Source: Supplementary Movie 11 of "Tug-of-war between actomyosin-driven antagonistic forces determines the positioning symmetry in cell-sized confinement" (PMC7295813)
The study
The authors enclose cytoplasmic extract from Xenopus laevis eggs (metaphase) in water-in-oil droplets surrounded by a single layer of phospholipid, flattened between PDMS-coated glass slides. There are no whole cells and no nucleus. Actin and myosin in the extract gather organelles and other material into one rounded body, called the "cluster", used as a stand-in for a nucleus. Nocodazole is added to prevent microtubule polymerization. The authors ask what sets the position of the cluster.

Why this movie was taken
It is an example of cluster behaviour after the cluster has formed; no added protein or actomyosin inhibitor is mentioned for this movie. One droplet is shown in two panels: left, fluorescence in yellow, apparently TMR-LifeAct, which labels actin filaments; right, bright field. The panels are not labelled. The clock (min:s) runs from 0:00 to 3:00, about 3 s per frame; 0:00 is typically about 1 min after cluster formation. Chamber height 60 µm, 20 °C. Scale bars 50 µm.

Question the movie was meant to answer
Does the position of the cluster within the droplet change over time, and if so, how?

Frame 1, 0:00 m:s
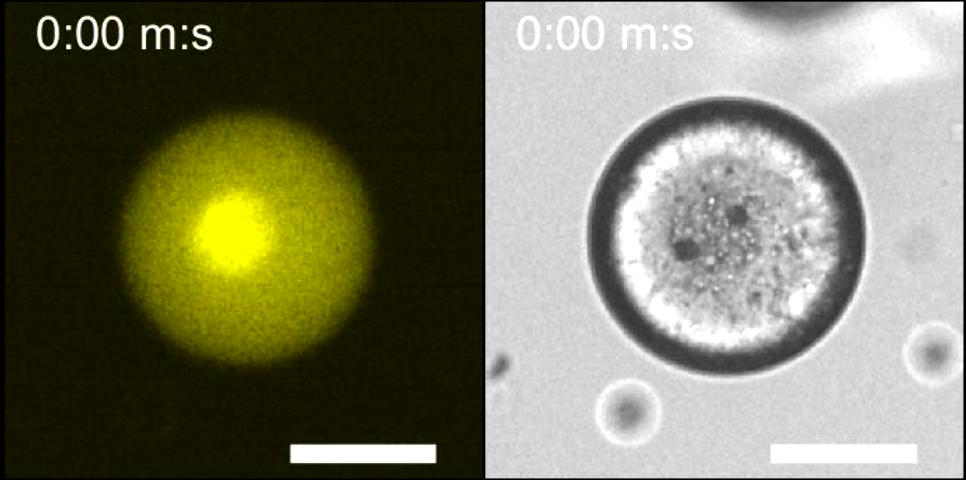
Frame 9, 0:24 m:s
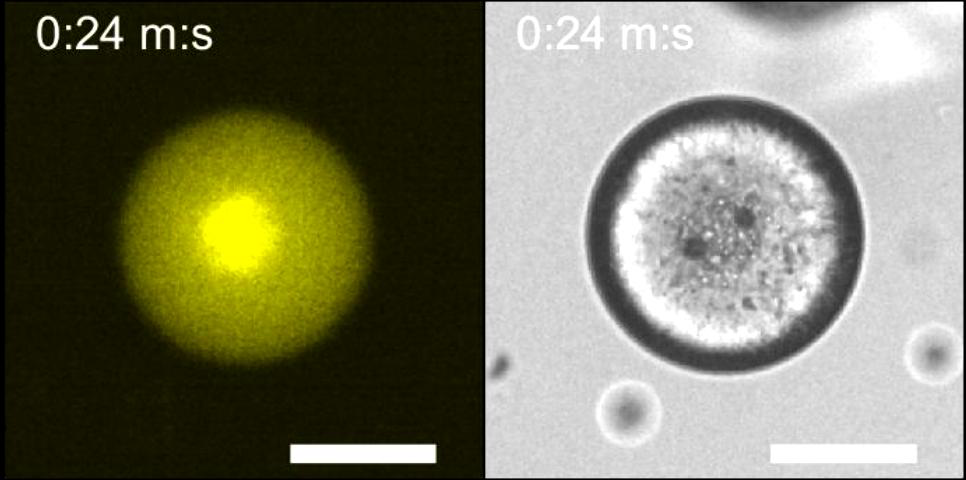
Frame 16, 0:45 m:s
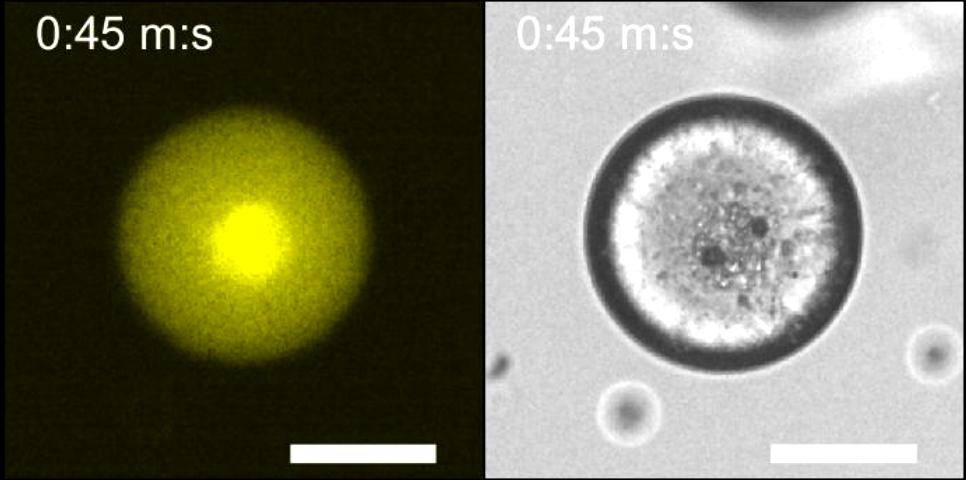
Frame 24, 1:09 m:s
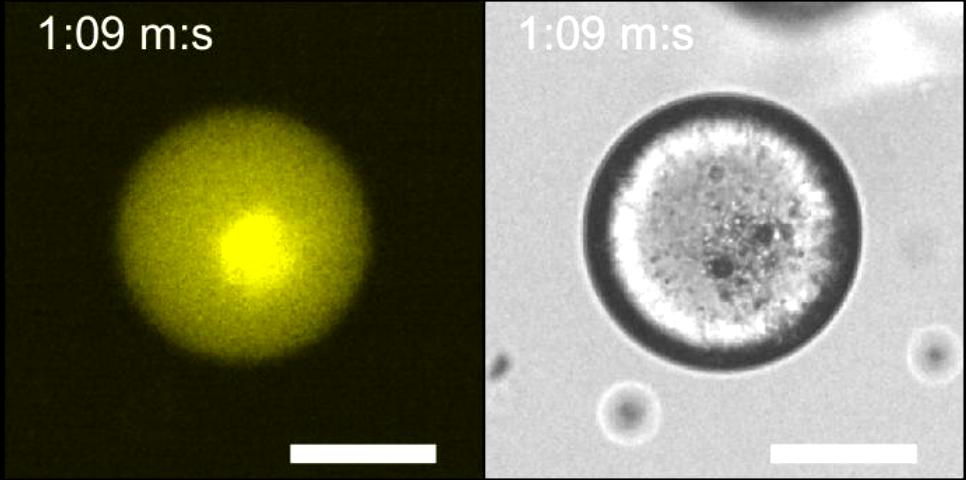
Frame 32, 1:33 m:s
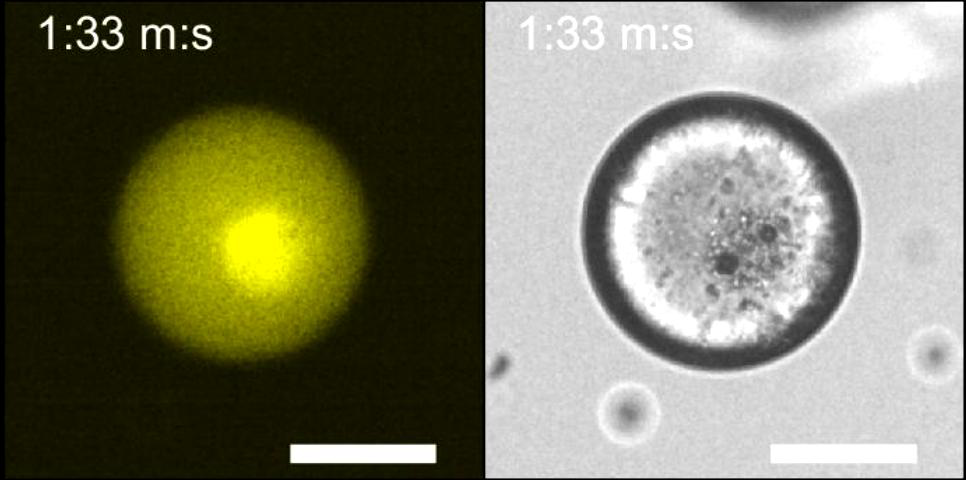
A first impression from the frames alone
Cluster speeds up through the geometric centre, with no slowing there. Seen: the LifeAct-rich body starts about 5 µm off centre, edges inward, then reaches roughly 18-20 µm/min while crossing the middle and keeps that pace beyond it. Established: at this scale inertia is negligible, so speed follows the instantaneous net force or flow. A force that vanishes at the centre and restores toward it cannot give this path. Inference: the force was already directed to the far side before the cluster became eccentric toward it. The starting offset therefore did not select the final side, and the pull or push engaged while the cluster was still on the opposite side. That would require a long-range link or flow of about half a droplet width, not capture by the nearest boundary.

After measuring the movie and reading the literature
Organelle cluster speeds through the droplet's centre
In one droplet of frog-egg extract, the organelle cluster started slightly left of the middle, moved fastest while passing through the middle and just beyond it, and ended on the opposite side.

This is one event in one droplet, and its cause is untested: no cut, no 3D stack and no clear actin image of bridges exists for it.

What is seen: the organelle cluster begins about 5 µm left of the droplet centre and ends about 15 µm to the right. It moves at 3-6 µm/min for 20 s, accelerates, passes within 0.25 µm of the projected centre at frame 13 while moving at about 15 µm/min, and peaks at 19 µm/min 1.9 µm beyond. Unsmoothed steps, added noise and two dark bodies in bright field give the same result. The first reader's 'keeps that pace beyond it' is true for about 4 µm only; speed then falls threefold.

What follows: with negligible inertia, a force that vanishes at the centre cannot alone explain this. The net force therefore probably pointed to the far side before the cluster got there. Material around the cluster hardly moves, so whole-droplet flow is unlikely in the focal plane. A contractile bridge to the lower right, the authors' own mechanism, is the simplest source (about 50%). A wave handing over to a bridge, a lopsided end to the first contraction (the cluster is still compacting), or a 3D path that misses the centre all remain open.

Evidence that went against me: bright-field texture is stronger on the future side from the first frames, and I first read this as a destination marked in advance. The control failed. In Movie 12 texture points about 100 degrees away from the cluster's side, and in Movie 10 it only marks the cluster itself, so it predicted direction in 0 of 2. LifeAct shows almost no excess on the far side beforehand. My wave test shows cycles in Movie 12 but none clear in Movie 10 either, so its silence here is weak.

The stronger claim, that a special long-range link is needed, is not supported. Near and far gaps were about 23 and 33 µm; with the paper's filament length the far side is about threefold less likely, an ordinary draw in the stochastic bridge model (inference).

Counts: crossing in 0 of 3 other tracked droplets; Movie 13 ends about 80 degrees from its first offset. In Fig. 2g, by eye, three of five outward tracks keep their starting side, one crosses and one is unclear. The crossing is plotted as the blue trace of Fig. 2h without comment in the passages read. The eLife model's closest-boundary assumption does not fit this droplet in projection; that remark is all that is new.

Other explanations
(a) Centring wave handed over to a bridge beyond the centre, 20%. For: waves drive centring (Supplementary Fig. 11) and the first 5 µm is inward. Against: peak speed is past the centre; no inward ring in the LifeAct kymograph; the halo measure that shows a clear cycle in Movie 12 (SD 0.029, top periods 86-100 s) shows none comparable here (SD 0.015, mostly slow trend, a weaker 61 s component). But the same measure also finds no clear cycle in Movie 10, so widefield blur can hide waves.
(b) Lopsided end of the first network contraction, 20%. For: the cluster is still compacting (bodies 21.8 to 19.3 µm apart by fr 17, 16.2 at the end). Cannot be separated from a far-side bridge here.
(c) 3D path, tilt or sedimentation, 10%. Depth is unknown in a 60 µm chamber, and the eLife work reports symmetry breaking toward top or bottom in flattened droplets. Against: both bodies translate together with little rotation (-32 to -35 degrees, fr 1-19).
(d) Drift, segmentation, saturation or repeated frames: excluded.

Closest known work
Nearest: PMC7295813 (source, opened). Same droplet, trajectory plotted, bridge pulling proposed and tested by cutting in another droplet. Left as new: only the remark that this cluster is fastest near the centre and ends opposite its start.
PMC7173961 (eLife 2020, passages opened): same kind of droplets; transient boundary attachment decentres the aggregate. Its model assumes, for simplicity, pull to the closest boundary. This path goes to the farther side in projection. No centre-crossing found in the passages read.
PMC13639344 (2026 review, passages opened): position random by symmetry; small initial deviation or local filament differences can bias direction. This droplet does not follow the first bias; the second is untested here.
PMC5067607 (abstract only): anisotropic attachment steers contraction in a purified gel.

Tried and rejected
- Drift, repeated frames, thresholds, smoothing: rejected as causes.
- Carrying by whole-droplet flow: not seen by block matching, which recovers the known cluster motion.
- Resolved inward wave: not seen, sensitivity limited as stated.
- Early texture as a general predictor of final side: failed in Movies 10 and 12; the claim 'destination marked in advance' was withdrawn as a conclusion.
- Discarded: first LifeAct kymograph with a wrong vertical centre (redone in 19); crashed texture step (redone in 38); bad Movie 10 outline in a check (redone in 40); drifting Movie 13 outline (fixed early-frame centre used in 29).

